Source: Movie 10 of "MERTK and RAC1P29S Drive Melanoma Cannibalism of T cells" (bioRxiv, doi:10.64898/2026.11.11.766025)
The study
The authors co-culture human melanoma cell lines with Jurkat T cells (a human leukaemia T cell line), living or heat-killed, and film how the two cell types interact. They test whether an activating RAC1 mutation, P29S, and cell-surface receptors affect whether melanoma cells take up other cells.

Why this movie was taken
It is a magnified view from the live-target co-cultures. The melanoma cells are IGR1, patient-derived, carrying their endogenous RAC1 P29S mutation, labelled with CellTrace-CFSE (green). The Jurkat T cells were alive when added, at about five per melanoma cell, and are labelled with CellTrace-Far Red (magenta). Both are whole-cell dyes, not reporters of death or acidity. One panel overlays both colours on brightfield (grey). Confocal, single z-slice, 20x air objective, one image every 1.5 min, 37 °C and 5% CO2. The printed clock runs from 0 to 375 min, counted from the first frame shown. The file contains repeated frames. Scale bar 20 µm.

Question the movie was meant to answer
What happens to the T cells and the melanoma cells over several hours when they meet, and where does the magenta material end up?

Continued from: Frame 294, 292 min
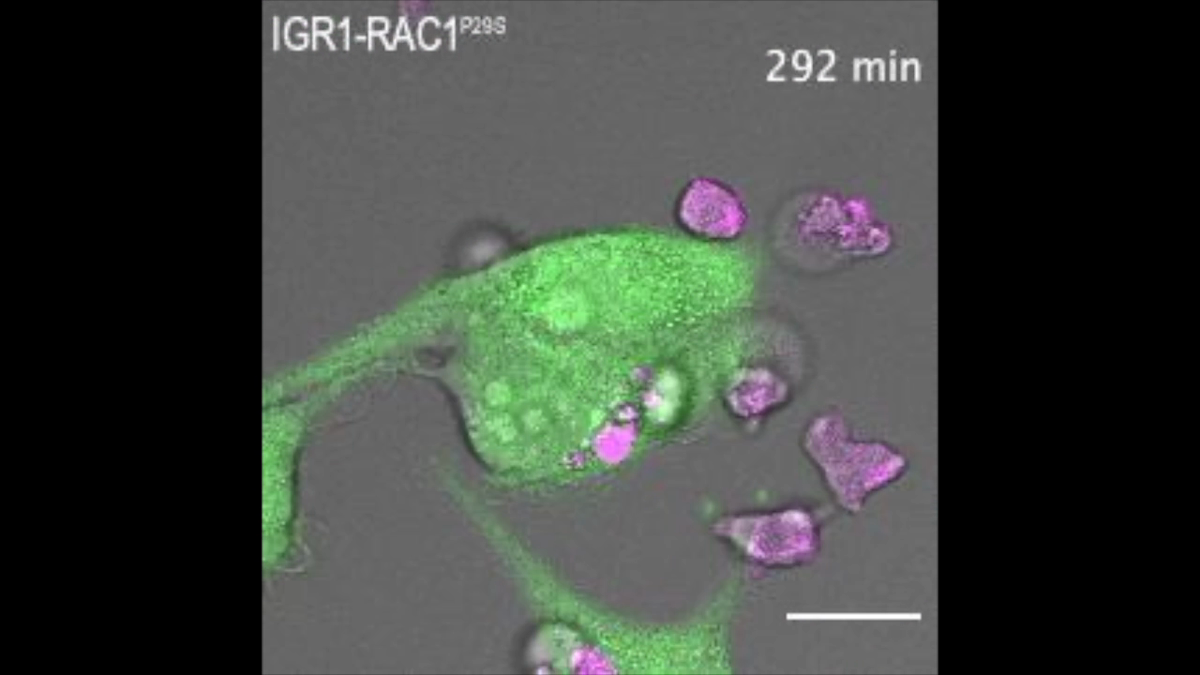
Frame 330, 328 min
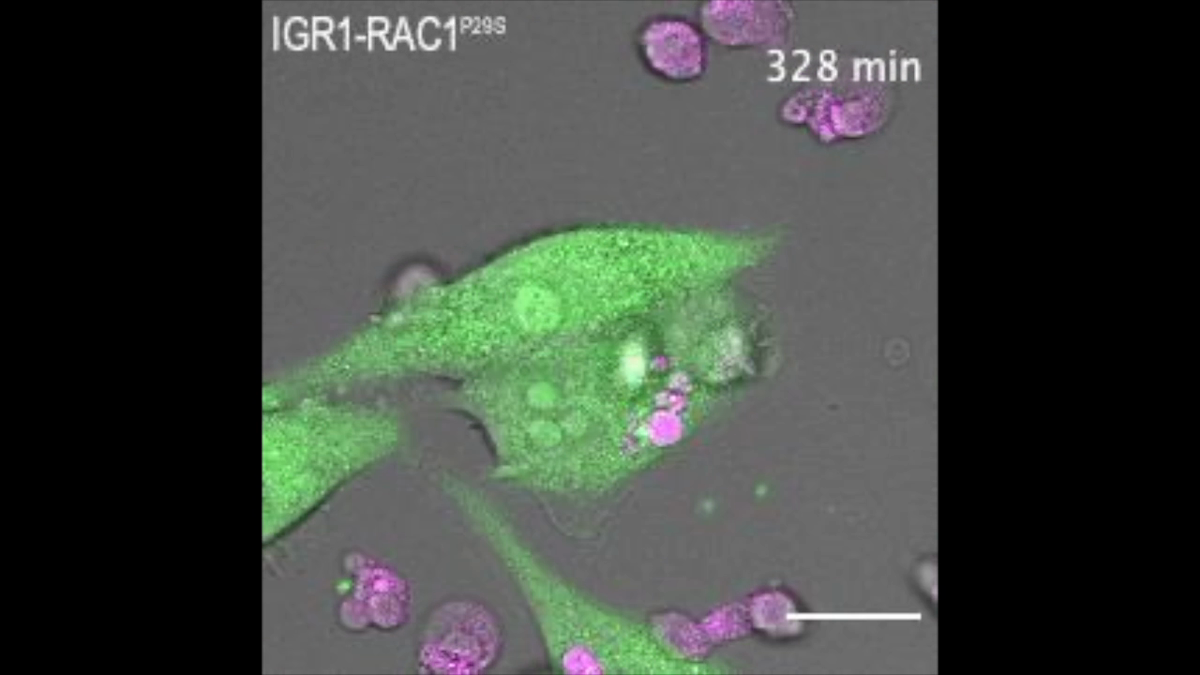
The two overlapping melanoma cells now move in opposite directions, and the lower, flatter one holds the Far Red. The upper cell narrows into a spindle with a sharp border as its single large nucleolus shifts about 4 µm rearward, while the lower cell's three nucleoli advance about 6 µm tipward. The bright mass advances by the same distance, so most of its movement now is cell migration. Its chain of Far Red bodies stays distinct and keeps displacing CFSE, without clear fusion.

The large refractile remnant stays over the lower cell, beside the chain, and by 328 min lies slightly inward of it. CFSE continues beneath it, so it is still being carried on the surface. Surface flow driven by the actin cortex could move it this way.

The lower cell also keeps its ballooned T cell at the tip, with its balloon plain again at 304 min. By 328 min, within about 2 min, its speckled core gives way to a pale lump overlapped by CFSE and ruffled lamella. That could be RAC1-driven enclosure, but such a fast change fits a shift in height at least as well. The dense upper T cell drifts away by 304 min without being taken up.

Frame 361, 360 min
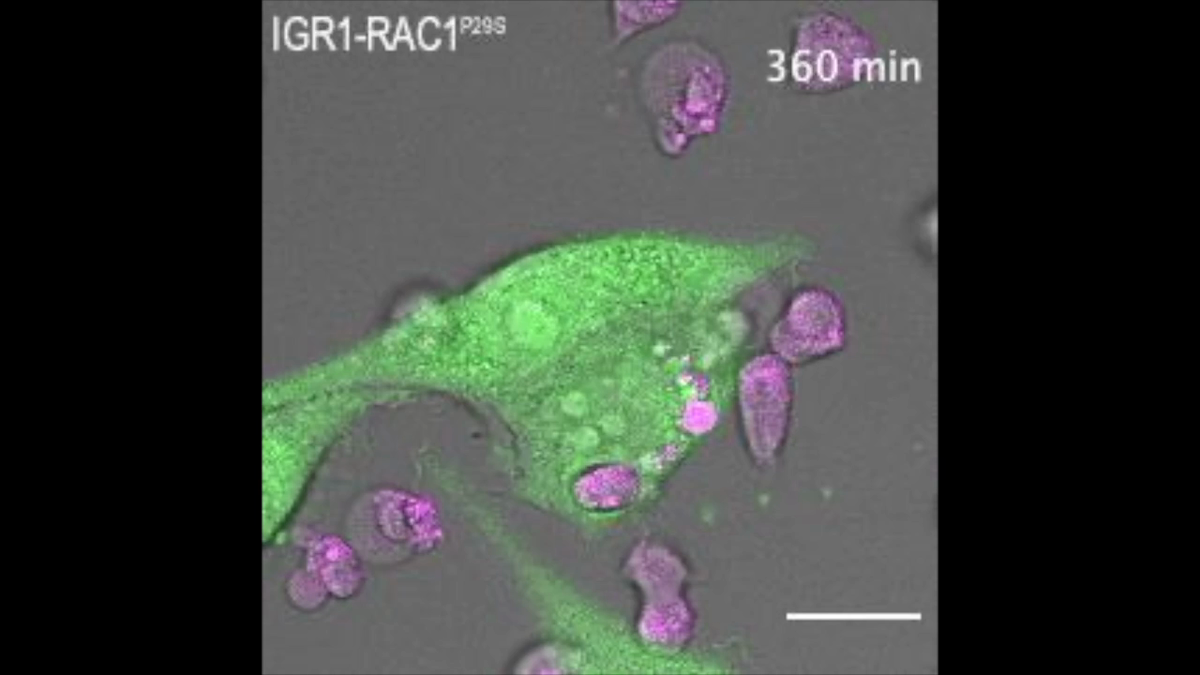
The lower melanoma cell may now be engulfing the T cell remnant that crossed its upper surface. The pale, refractile remnant holds beside the Far Red chain until 343 min, moves quickly to the cell's lower margin by 349 min, partly overhangs it at 351 min, and appears as several bright spots at 354 min. Until then the CFSE beneath it is undisturbed, so it lay above the cytoplasm. By 357 min a gap opens in the CFSE, and by 360 min it holds a speckled Far Red oval, about 9 by 6 µm, with CFSE all round. The oval now displaces melanoma cytoplasm in this slice. A RAC1-driven cup could do this, but so could a body sinking into a pocket or against the cell's flank, and I infer from continuous tracking that the refractile body and the oval are the same. Its area, about 43 µm², is roughly a third of a live T cell's, as expected for a shrunken remnant.

The ballooned T cell at the tip shows its balloon and Far Red core again by 349–354 min, then fades, favouring height changes over enclosure. Two motile T cells reach that edge by 354 min, without a cup. The older Far Red mass stays bright and advances about 5 µm with the nucleoli, again as carried cargo.

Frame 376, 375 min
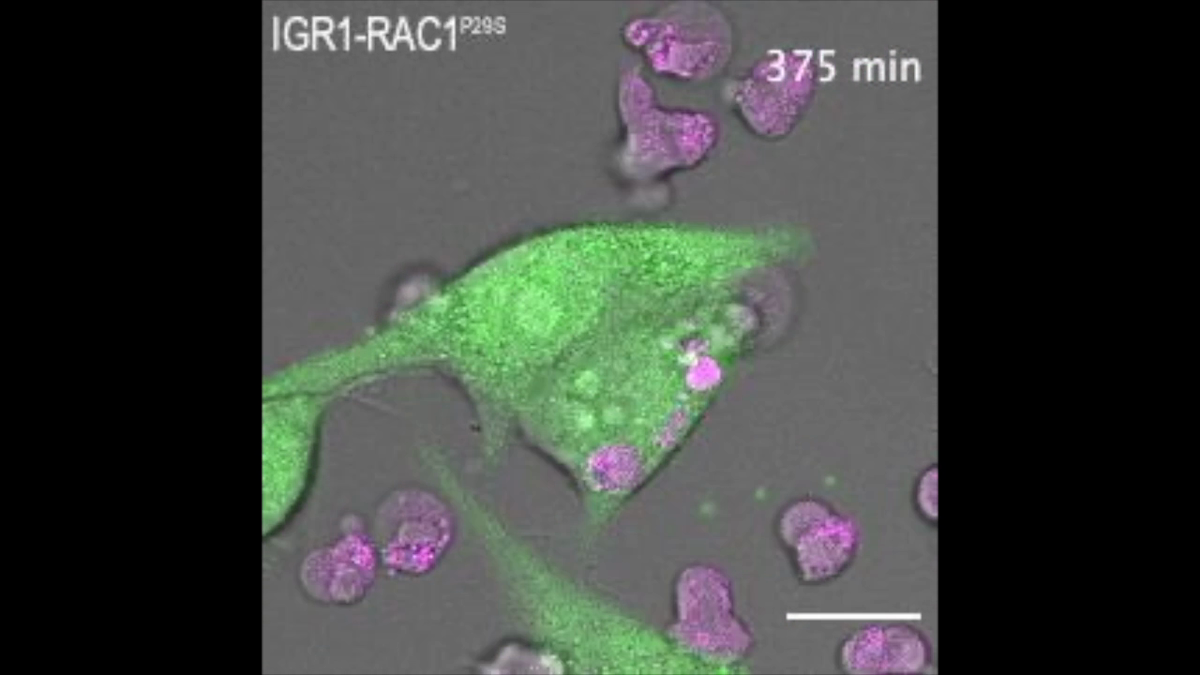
The lower melanoma cell keeps the T cell remnant within its outline, which strengthens the case for uptake. As the cell draws its lower margin into a narrow tail from about 367 min, CFSE stays around the Far Red oval, which moves about 3 µm with the nucleoli instead of being left outside. Its dark rim fades between 361 and 367 min as it becomes rounder, about 8 by 7 µm, and duller. A vacuole membrane closing tightly around its cargo would do this, but so would a focus shift. One slice cannot prove that the vacuole is sealed.

The motile T cells are not captured: two touch the edge at 361 min and are away by 364 min, when another probes the lower margin with fine spikes, then leaves. The ballooned T cell remains outside at the tip.

So Far Red material ends in three forms: a rounded remnant of a T cell, smaller fragments strung in a chain, and older, compact cargo. Live T cells come and go, and the material seen entering had already rounded or broken up. The bright mass advances about 6 µm, more than the nucleoli, so it is again being moved within the cell.

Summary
Two overlapping IGR1 melanoma cells meet crawling T cells, and one T cell held at the tip appears to die there and is then taken up in pieces. It is docked from about 24 min, still changes shape at 141 min, bulges into blebs from about 174 min and falls apart between 190 and 219 min. From 213 min its round fragments sit in gaps in the melanoma CFSE, move inward by 244 min and form a chain by 292 min in the lower cell. A separate drifting fragment is caught by a ruffle at 262 min and lies inside the outline by 266 min. The larger remnant, probably of the same T cell, rides on the lower cell's upper surface, then from 357 min becomes a Far Red oval surrounded by CFSE. Most living T cells touch and leave. IGR1's own RAC1 P29S is known to stay largely GTP-bound (PMC12702776), which could drive lamella and cup formation, but RAC1 activity is not imaged here.

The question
The movie answers this largely. Some T cells stay motile and leave, others balloon away from contact, and at least one blebs and breaks up while attached. Far Red material ends in the lower melanoma cell as an older bright mass, smaller bodies and a rounded remnant about a third of a live T cell's area. The best times are 171–184 min for death in contact, 213–244 and 262–267 min for fragments, and 357–375 min for the oval. Gaps in the CFSE show that these pieces displace cytoplasm, but one slice cannot prove sealed compartments. The bright mass was taken up before filming, if at all, and a separate melanoma cell below also carries a Far Red body of unseen origin. Identity of the oval rests on following a refractile, often out-of-slice body.

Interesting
First, two T cells bleb and shrink while touching a melanoma cell, one within minutes at 60 min and one at about 174 min after long docking. Contact may kill before engulfment. In fly ovaries, hyperactive Rac makes cells take bites that kill their neighbours (PMC13079925). I am fairly sure of the order, contact then blebbing then fragment uptake, for the tip T cell, but not of the cause. T cells also balloon or shrink away from melanoma cells, so some die anyway. Caspase and Annexin V reporters, T cells alone, and wild-type RAC1 cells with death rates scored in and out of contact would test it.

Second, material is selected by state: fragments enter within minutes, while the ballooned T cell, the dense upper T cell (adrift by 304 min) and motile T cells stay outside. In other non-professional phagocytes, dead leukocytes are taken up more readily (PMC8325834). Size may matter as much as death. I am moderately sure of the contrast. Offering sized T cell fragments and whole apoptotic T cells, with a membrane marker and z-stacks, would test it.

Third, the bright mass shrinks in outline from about 26 µm² at 88 min to 11–15 µm² by 330–365 min. That could be compaction or slow digestion. Confidence is low, because its display is close to saturation, so dye loss cannot be read, and one slice may miss its widest part. LAMP1 and pH reporters with a cathepsin probe, plus longer filming, would test it.

